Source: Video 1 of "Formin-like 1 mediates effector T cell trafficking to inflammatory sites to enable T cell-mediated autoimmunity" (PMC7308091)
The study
The authors made mice lacking the actin regulator Formin-like 1 (FMNL1) and compared their T cells with wild-type T cells, asking whether and at which stage FMNL1 matters when T cells interact with and cross blood vessel walls.

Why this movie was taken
It is the wild-type control example from a flow-chamber assay. Mouse T cells activated ex vivo were dye-labelled, control and FMNL1 knock-out cells were mixed 1:1, and they were perfused over a monolayer of bEnd.3 mouse brain endothelial cells pre-treated with TNF-α and CXCL10, under shear flow (2 dyne/cm2). Left panel: phase contrast. Middle: CellTrace Yellow fluorescence (shown red), a dye filling the control T cell. Right: overlay. In phase contrast, a T cell or part of one above the endothelium shows a white halo; parts beneath it do not. Images were taken every 20 s on a spinning-disk confocal microscope; the printed clock (min:s) runs from 00:00 to 09:00. Scale bar 10 µm.

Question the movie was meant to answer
How do the shape, movement and phase halo of a control T cell on the endothelium under flow behave over time?

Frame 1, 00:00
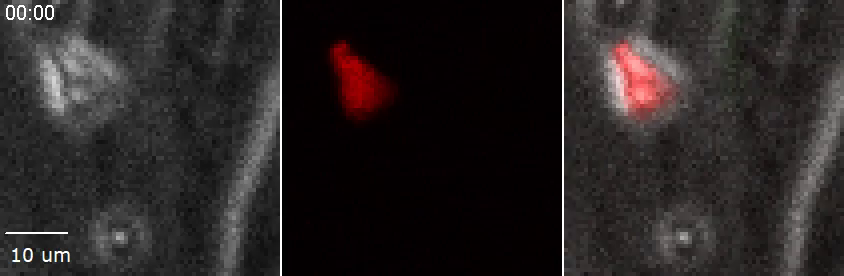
An activated T cell is holding onto inflamed brain endothelium against the flow, already polarised and apparently still on the luminal side. Bright phase halo lines both flanks of its body, so at least most of the cell lies above the monolayer. CellTrace Yellow fills a wedge roughly 12 µm long, with one narrow end and one broad end where the signal thins out. The broad end is probably a flattened, actin-rich leading edge and the narrow end the uropod, though only movement will confirm this. The weaker halo around the broad end could mean a thin lamella just as well as insertion beneath the endothelium.

From other work, TNF-α makes endothelial cells display adhesion ligands such as ICAM-1 and VCAM-1, while surface-bound CXCL10 signals through CXCR3 to activate T-cell integrins. The T cell then arrests, spreads, crawls in search of a permissive site, and pushes protrusions through the barrier, usually at a junction. Its body and stiff nucleus must follow, which demands actin remodelling and actomyosin force. FMNL1, an actin-regulating formin, could act at any of these steps.

This wild-type cell sets the reference: shape and displacement will report crawling, and loss of halo while the dye remains will report passage underneath.

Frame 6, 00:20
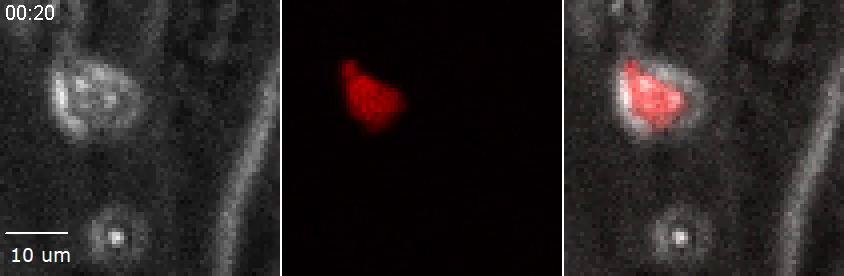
The T cell is crawling over the endothelium while still attached under flow. Its dyed body has advanced about 3 µm in 20 s, roughly 10 µm/min, while nearby endothelial features barely shifted. It moves broad end first, which supports the earlier reading of that end as the front and the narrow end as the uropod. Front and rear came forward by nearly the same amount, about 3.5 µm each, so the wedge kept its length of about 12 µm. The uropod is therefore releasing about as fast as the front advances: actin polymerisation and new integrin bonds, perhaps LFA-1 on ICAM-1, probably hold the front while myosin II contraction frees the rear. The flow may add some push, but its direction is not indicated, and an advance with so little change of shape cannot by itself separate crawling from dragging.

Halo now surrounds more of the cell, including the broad end. This weakens the idea that the front was already inserted beneath the endothelium, although a slight focus change could also sharpen the halo. No part of the cell is clearly crossing yet.

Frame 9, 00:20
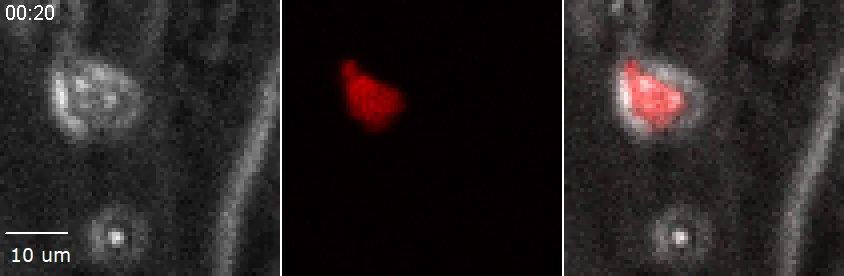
The T cell has done nothing new that we can interpret: the clock still reads 00:20 and its dye, outline and halo are unchanged, so this is the same recorded moment and not evidence that the cell paused or arrested. The crawling estimate of about 10 µm/min still rests on a single 20 s step.

The held view does qualify the earlier halo reading. The halo is strongest along one flank and only a thin, dimmer rim curves around the broad front, a few micrometres beyond the CellTrace Yellow edge. That rim may include a thin, dye-poor lamella as well as optical halo, so it fits a cell still above the endothelium but cannot exclude small protrusions probing beneath it.

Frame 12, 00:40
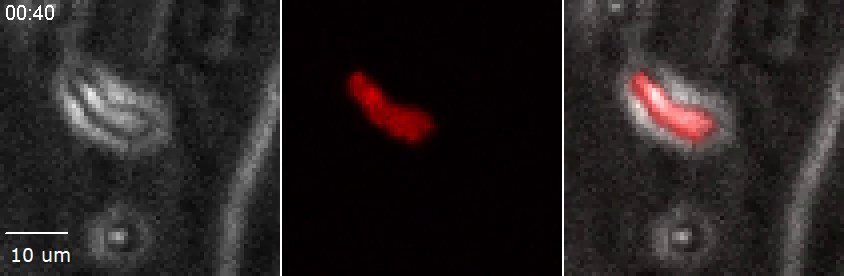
The T cell has moved into an extending phase of crawling. In 20 s its front gained about 6 µm while its rear advanced only about 2.5 µm, so the CellTrace Yellow-filled wedge became a slender, slightly bent body about 16 µm long and 4-5 µm wide. In the previous step front and rear had kept pace, so the rear now lags for the first time. Actin polymerisation is probably driving the front forward while cortical actomyosin narrows the body and rear adhesions release more slowly. Flow could also stretch a cell held at its rear, and the unknown flow direction leaves that open.

Phase halo still runs along both flanks and continues, more dimly, around the front. The T cell therefore remains mostly or wholly on the luminal side, and the narrowing reads as a change of shape during crawling, with no sign yet of squeezing through the endothelium.

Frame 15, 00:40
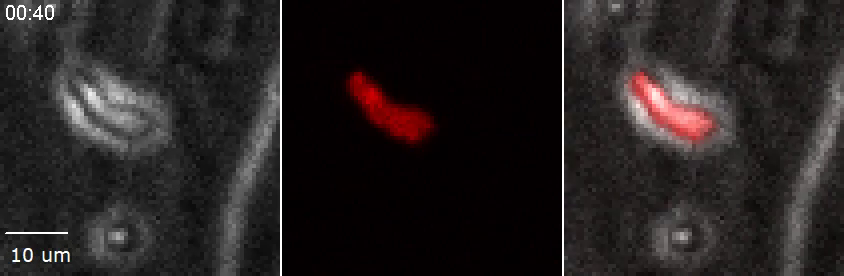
The T cell shows no new behaviour here: the clock still reads 00:40 and its dye, outline and halo are unchanged, so this is the same recorded moment and says nothing about pausing or arrest.

The held view does show that the T cell's front half points in a slightly different direction from its rear half, bending the CellTrace Yellow-filled body. The front may be steering onto a new path, perhaps because fresh actin protrusion and integrin bonds form off the old axis while the rear still lies along the earlier track. Flow acting on a cell anchored at its rear could bend it too. A dim halo still extends about 3 µm past the dye at the front, similar in width to the brighter halo along the flank. That fits a front still above the endothelium, although a small protrusion underneath would be hard to detect.

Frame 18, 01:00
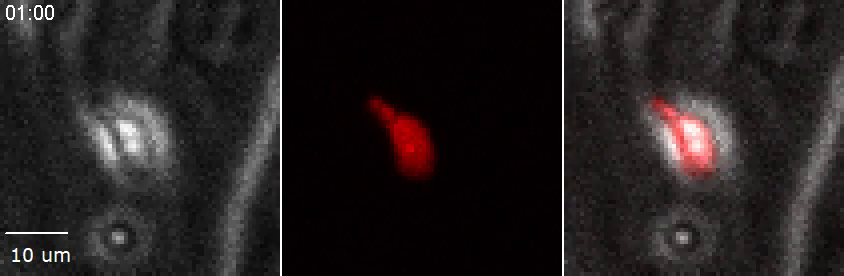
The T cell is swinging its front onto a new heading while drawing most of its contents forward into it. The CellTrace Yellow-filled body has become a compact front about 10 µm long and 6 µm wide, trailing a thin tail about 4-5 µm long. The rear tip advanced roughly 4-5 µm, so the tail is moving too. It is probably a uropod held by slowly releasing adhesions, while rear actomyosin contraction pushes cytoplasm, and perhaps the nucleus, forward. The dye's centre moved about 5-6 µm in 20 s, faster than the first step.

The new heading turns away from the direction in which the front had bent at 00:40, so that bend did not set a lasting path as I suggested.

Bright halo along both flanks keeps the main body on the luminal side. Halo at the leading tip is now faint, where a rim was visible before. The tip may be probing beneath the endothelium, but flattening or a focus change could do the same; persistence will decide.

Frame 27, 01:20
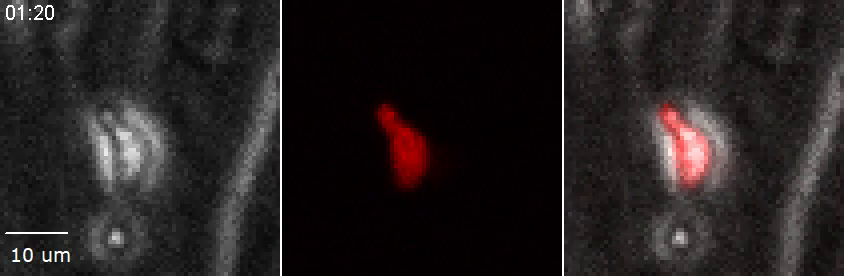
The T cell has slowed and is steering again while its rear is reeled in. Its body moved only about 1.5 µm in 20 s, against 5-6 µm in the previous step, and the front pivoted relative to the tail. The CellTrace Yellow-filled tail tip advanced about 2 µm and the tail became shorter and thicker, so its contents are probably being drawn forward by rear actomyosin contraction as adhesions let go.

The main new event is a very faint CellTrace Yellow-filled fringe, about 3-4 µm wide, along one flank of the front half. The cell is probably starting a thin, dye-poor protrusion to one side of its path, which would fit slowing while new actin assembly and integrin bonds form off the old axis. The fringe still lies within the cell's own halo, so its level relative to the endothelium cannot be told.

Halo runs along both flanks almost to the front, so the main body is still luminal. The gap in halo at the leading tip has persisted, which keeps a small probe beneath the endothelium possible, though a thin, flattened edge explains it equally well.

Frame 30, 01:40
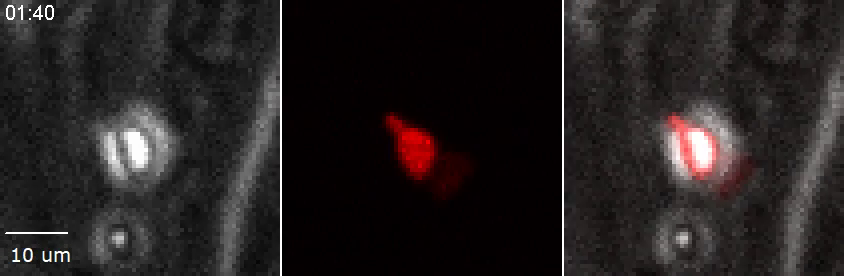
The T cell has probably begun to cross: it has pushed a broad, thin protrusion beneath the endothelium while its body stays above. In 20 s the faint fringe at its flank roughly doubled in area into a dim CellTrace Yellow-filled lobe about 6 µm across, ahead and to one side of the body. The lobe extends past the phase halo, has no bright rim of its own, and its outer part is as dark in phase as the bare endothelium beside it. In the same kind of assay, such halo-free projections are read as pseudopods inserted under the endothelial cells (PMC3777879). The weak dye fits a flat sheet holding little cytoplasm, or one below the focal plane. A luminal lamella remains possible if too thin to make a halo, so persistence and filling will be the test.

The body moved only about 1.5 µm, while its tail tip came forward about 2 µm. The slowing at 01:20 now looks more like settling at a crossing site. The much brighter phase signal over the body suggests that it has become rounder and taller. Arp2/3- or formin-driven actin polymerisation probably extends the lobe, while the bulky contents, probably including the nucleus, remain on the luminal side.

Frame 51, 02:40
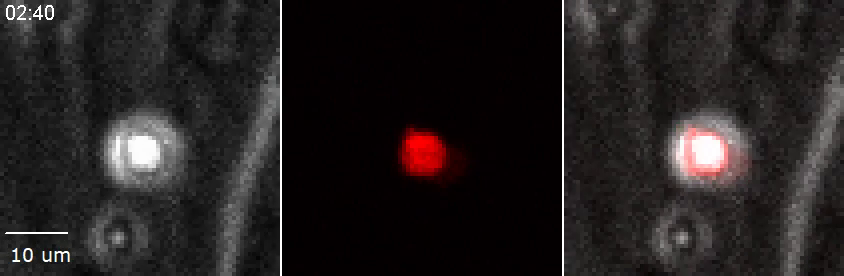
The T cell has stopped crawling and pulled its protrusion back, so this first attempt to cross has not taken hold. The dim CellTrace Yellow-filled lobe spread slightly further by 02:00, then shrank over the next 40 s to a remnant about 3 µm long beside the body. At its widest its outer part was, if anything, darker in phase than the bare endothelium around it, which favours a brief sub-endothelial probe over a thin luminal lamella. It failed the persistence and filling test, so a probe was made but no crossing followed. A focus shift could dim the lobe, but its extent shrank too. In another flow-free imaging study, some T cells likewise drew sub-endothelial pseudopods back to the luminal side when these met endothelial focal adhesions (PMC5810271); nothing here reports adhesions.

The tail was also absorbed, leaving a compact body about 7 µm across that moved less than 2 µm in a minute. Halo now encircles it and its centre is brighter in phase, which fits a rounder, taller luminal cell. Probably actin disassembly and cortical actomyosin contraction outweigh protrusion, while remaining integrin bonds hold the cell against flow. It may be resetting its polarity before probing again.

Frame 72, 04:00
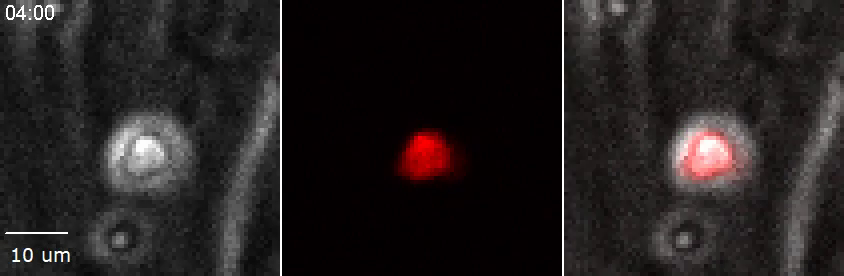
The T cell is probing nearly the same spot again without committing its body. Between 02:40 and 03:20 the remnant beside the body regrew into a dim CellTrace Yellow-filled fan about 5 µm long and 8-9 µm wide, centred only 1-2 µm from the first lobe. It held to 03:40, then shrank to a stub by 04:00. Like the first lobe, it spread past the halo without a bright rim of its own, and its outer part was as dark in phase as bare endothelium, so a repeated sub-endothelial probe is likely, though a very thin luminal lamella is not excluded. In electron microscopy of another brain endothelium, T cells pushed many such protrusions across before inserting the nucleus (PMC8121105).

Its return on the same side, with the remnant never fully lost, weakens my 02:40 idea of a polarity reset: the cell probably kept a local site of actin assembly, perhaps at a permissive junction, with contraction periodically winning.

The body moved only about 1 µm, so adhesion still holds against flow. As the fan withdrew, the body broadened from about 7 to 9 µm, perhaps taking contents back and relaxing its cortex. Halo still encircles it, so it remains luminal. Its dimmer phase centre could mean flattening, but a nearby object dimmed too, suggesting a focus shift.

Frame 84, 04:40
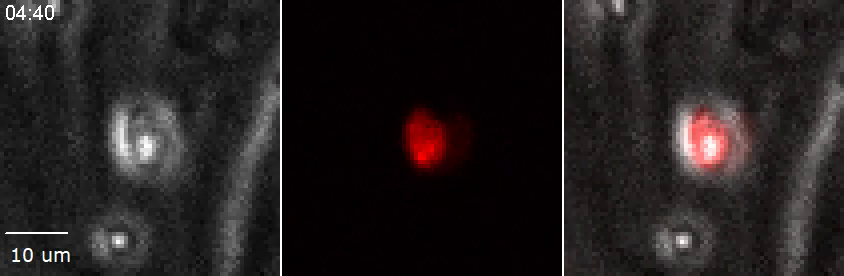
The T cell is extending from the same side for a third time, but along a different stretch of its edge, while its body stays on the luminal side. At 04:20 the stub had thinned into a faint band along the flank and the body had narrowed; by 04:40 a dim CellTrace Yellow-filled lobe had regrown, about 4 µm long and 8-9 µm wide. It is centred roughly 3-4 µm from the earlier lobes, because the body shifted about 2 µm sideways and the protruding edge moved with it. The cell therefore keeps a protrusive side, which suggests stable local actin assembly, but it is sampling a new patch of endothelium. The weak dye means little cytoplasm has entered so far.

The body narrowed from about 9 to 7 µm and lengthened to about 10 µm across the direction of the lobe. Cortical actomyosin may be squeezing it, while adhesions still resist flow.

Halo is strong on the flank opposite the lobe and weaker on the lobe's side, but it still covers most of the lobe, so this protrusion is not yet clearly under the endothelium. The neighbouring object's centre brightened too, so a focus shift may contribute; the lobe must persist and fill to show crossing.

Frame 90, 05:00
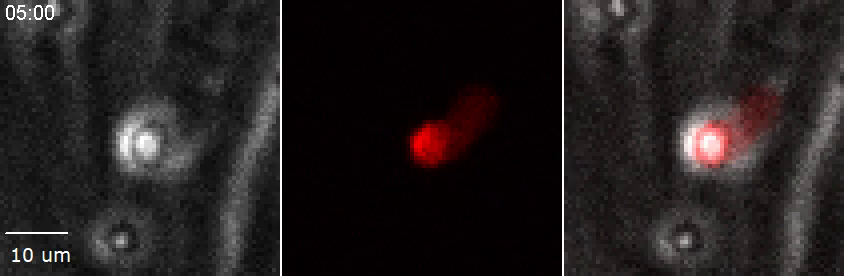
The T cell is now probably committing to cross: its third protrusion has burst forward into a long arm beneath the endothelium while the body stays above. In 20 s the dim CellTrace Yellow-filled lobe narrowed to about 5-6 µm and lengthened to about 10 µm, its tip gaining roughly 7 µm, well beyond either earlier probe. The outer arm contains clear dye but has no bright halo, whereas halo remains strong around the opposite side of the body and opens where the arm leaves it. A faint halo beside the arm's base suggests that this part is still luminal.

The body shrank from about 10 to 7 µm in its long axis and barely moved, so cytoplasm is probably passing into the arm. Actin polymerisation likely drives the tip, with rear actomyosin pressure assisting. The compact, phase-bright body probably still holds the nucleus, whose passage would be the harder step. Retraction remains possible, but a thin luminal lamella now fits less well.

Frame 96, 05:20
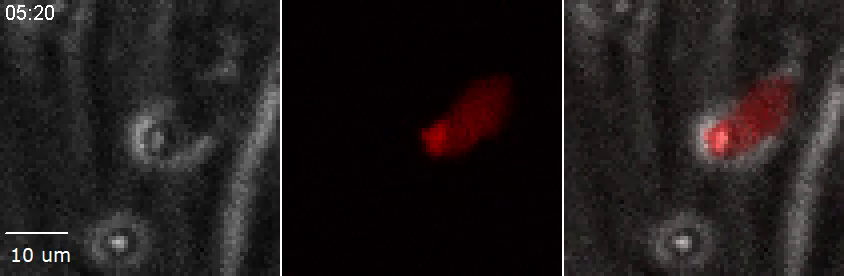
The T cell is now moving its bulk through the endothelium: the sub-endothelial arm is filling with cytoplasm while the part left on the luminal side shrinks. This meets the persistence and filling test that the two earlier protrusions failed. In 20 s the arm's tip advanced about 3 µm, slower than the previous burst, but the arm widened from about 5-6 to 7-8 µm and its CellTrace Yellow signal brightened. The luminal body narrowed from about 7 to 5 µm, its dye dimmed, and its rear advanced about 2 µm.

Its bright phase centre has faded while the neighbouring object's centre stayed bright, so real flattening or emptying is likelier than a focus shift. Halo now forms an open C around the rear, continuing along one flank of the arm's base, where part of the cell is probably still above.

Rear actomyosin contraction probably drives contents forward as actin expands the front. The nucleus may be entering too, but it is unlabelled.

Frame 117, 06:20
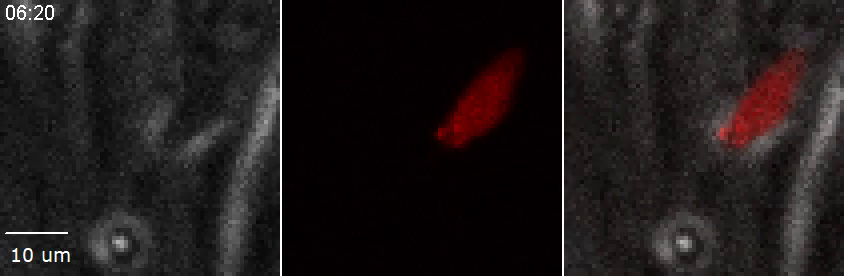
The T cell has brought nearly all of its body beneath the endothelium, with only its rear still in doubt. By 05:40 the compact, phase-bright luminal body had collapsed while the neighbouring object's centre stayed bright, so a focus shift is unlikely, and the dyed area became as dark in phase as bare endothelium. In the same assay, loss of the ring with stepwise darkening is how a crossed T cell is scored (PMC3777879). CellTrace Yellow became nearly even along the cell, except for a small bright rear knob that shrank and dimmed by 06:20. With no bulky body left above, the nucleus has probably crossed too, though it is unlabelled; in other work myosin IIA gathers behind the nucleus and is needed for that step (PMC3777879).

The front did not advance while the last of the luminal body emptied, up to 05:40, then gained about 4-5 µm over the next 40 s as the cell became a spindle about 20 µm long and 6-8 µm wide. The rear moved only about 3 µm in the minute, mostly in the second half, so it may still be held at the crossing site.

The halo's C has opened into two fading streaks beside the rear half, much weaker than the ring the luminal body had. They may mark a last luminal portion or endothelium raised around the cell.

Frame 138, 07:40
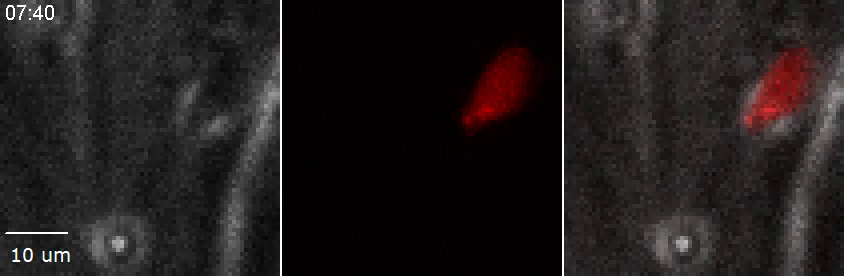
The T cell is drawing up its rear and redirecting its front, with its bulk apparently beneath the endothelium. The slender front gained only 1-2 µm by 06:40, then drew back by 07:00 as the body shortened and broadened. A dim CellTrace Yellow-filled fringe spread to one side at 07:00-07:20, toward the neighbouring bright endothelial ridge, and had largely withdrawn by 07:40. Actin protrusion is probably testing directions under the endothelium, perhaps confined by the matrix or overlying cells.

The rear moved about 4-5 µm, mostly by 07:00, while the front made little net progress, so the cell shortened from about 20 to 16 µm. Actomyosin contraction and adhesion release probably pull the narrow, dye-brighter rear in.

The two halo streaks shortened and travelled forward with the cell. This weakens my 06:20 idea of a rear held at a fixed crossing site, and fits endothelium raised around a moving cell. A last luminal portion remains possible, because the halo beside the rear has not vanished.

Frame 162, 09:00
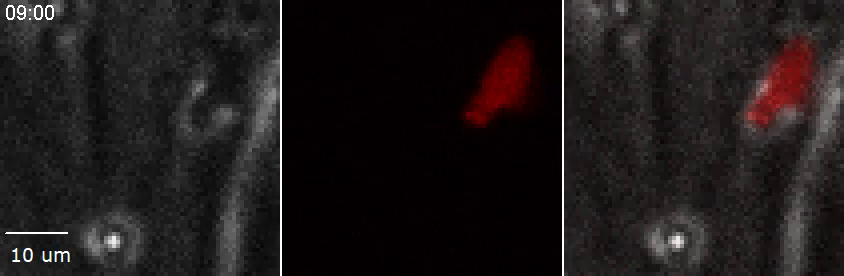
The T cell keeps exploring beneath the endothelium and has probably finished crossing, although a thin halo still traces its rear. By 08:20 its front had pushed out a narrow, dim CellTrace Yellow-filled tip, gaining about 6 µm, mostly by 08:00. It then drew most of this back by 09:00, for a net advance of only 1-2 µm. Actin protrusion probably keeps sampling paths there, with no lasting adhesion holding the new front.

The rear came forward about 2 µm by 08:20 and slipped back about 1 µm by 09:00, so the whole cell stretched and recoiled, leaving a tail 3-5 µm wide behind a body about twice as broad. Halo joined into a V around this tail by 08:00 and persisted as a U, even as the neighbouring object's focus varied. The rim is weak, about as bright as the nearby endothelial ridge. It moved forward and back with the cell, and it flanks ground where the advancing front was free of halo at 05:00-05:20. That favours endothelium raised around the moving cell. A thin luminal tail also gave only a faint rim early in the movie, so a last strand in the endothelial opening remains possible. The tail's dye-filled inside is dark in phase, like the broad front.

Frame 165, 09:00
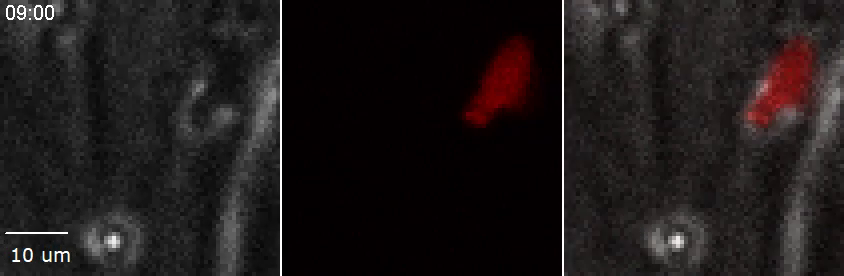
The T cell shows no new behaviour here: the clock still reads 09:00 and its dye, outline and halo are unchanged, so this is the same recorded moment and not evidence of arrest or failed crossing.

The held view does refine where the remaining rim lies. The halo closes weakly around the CellTrace Yellow-filled tail tip and is brightest at the shoulders where the tail meets the body, running to about mid-cell on one flank and only to the base of the tail on the other. Endothelium lifted more along one flank would explain this; a last strand leaving the luminal side obliquely would too. The front half contains clear dye without halo, as expected beneath the monolayer.

By the ring-loss and darkening criterion this cell counts as crossed, but only a view in depth could show whether the tail tip is free. What this wild-type cell does show is crawling, repeated probing, then rapid transfer of its body beneath the endothelium, followed by stretching and recoil there.

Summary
An activated T cell crosses inflamed endothelium by holding on with adhesion receptors, crawling, probing with actin-rich protrusions and then moving its bulk through. From 00:00 to about 01:00 this wild-type cell crawled on the luminal side at roughly 10-16 µm/min, halo along its flanks, stretching once to about 16 µm and then drawing in its rear. It slowed from 01:20 and became compact and phase-bright by 02:40. From 01:20 it extended thin, dye-poor lobes from one side; two grew past the halo and withdrew (by 02:40 and 04:00). A third, regrown by 04:40, became a long halo-free arm at 05:00. The share of CellTrace Yellow in the arm rose from about a quarter to nearly two thirds by 05:20, while the luminal body shrank, and it collapsed by 05:40. Actin polymerisation probably drove the arm; the unlabelled nucleus probably followed, which in other work needs myosin IIA at the rear (PMC3777879). From 06:20 to 09:00 the cell left its old luminal position entirely and its front extended and retracted beneath the endothelium, with a faint rim around its rear.

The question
The movie answers this clearly for shape and movement, and well for halo. The cell changed from a crawling wedge or slender body (00:00, 00:40) to a rounded, nearly stationary one with complete halo (02:40), then to an elongated cell with halo only around its rear (05:20). It ended as a broad, phase-dark front with a weakly rimmed tail (09:00). Ring loss with darkening is the scoring criterion for crossing in this assay (PMC3777879); most of it happened between 05:00 and 05:40, about four minutes after the first probe. The faint rim at 09:00 is as weak as an endothelial ridge and moves with the cell, so crossing is probably complete, though a last strand of tail in the opening cannot be excluded. One control cell cannot show what FMNL1 does; that needs many control and knock-out cells.

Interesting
1. Three protrusions arose on the same side, but the third started about 3-4 µm from the others and its arm swung to a new direction before it filled. The cell may have been searching along the endothelium and not simply pushing at one weak spot. The recurrence and the shift are clear; the cause is a guess. The knock-out example cell from the same study also pushes out dye-filled, phase-dark arms but draws each back, so probing alone does not ensure crossing. Test: label VE-cadherin and T-cell F-actin, and ask whether junctions open before filling.

2. Most of the dye entered the arm while its front was advancing fast (05:00-05:20); the front stalled only as the last of the luminal body emptied (to 05:40). The timing therefore does not separate pulling from the front from pressure behind, except perhaps for that last part, which may be the nucleus. Moderately sure of the timing, unsure of the force. Test: label the nucleus and myosin II, and inhibit myosin acutely, comparing FMNL1 knock-out cells.

3. A faint rim stayed around the rear for more than three minutes after the bulk transferred, and it travelled forward with the cell. Raised endothelium over a cell squeezed beneath it explains this best; slow uropod release is the alternative. In other work T cells crawling below the endothelium deform it and move slowly (PMC5810271). Test: record longer, in three dimensions with labelled endothelial membrane, and label LFA-1 to see whether adhesions persist at the rear.

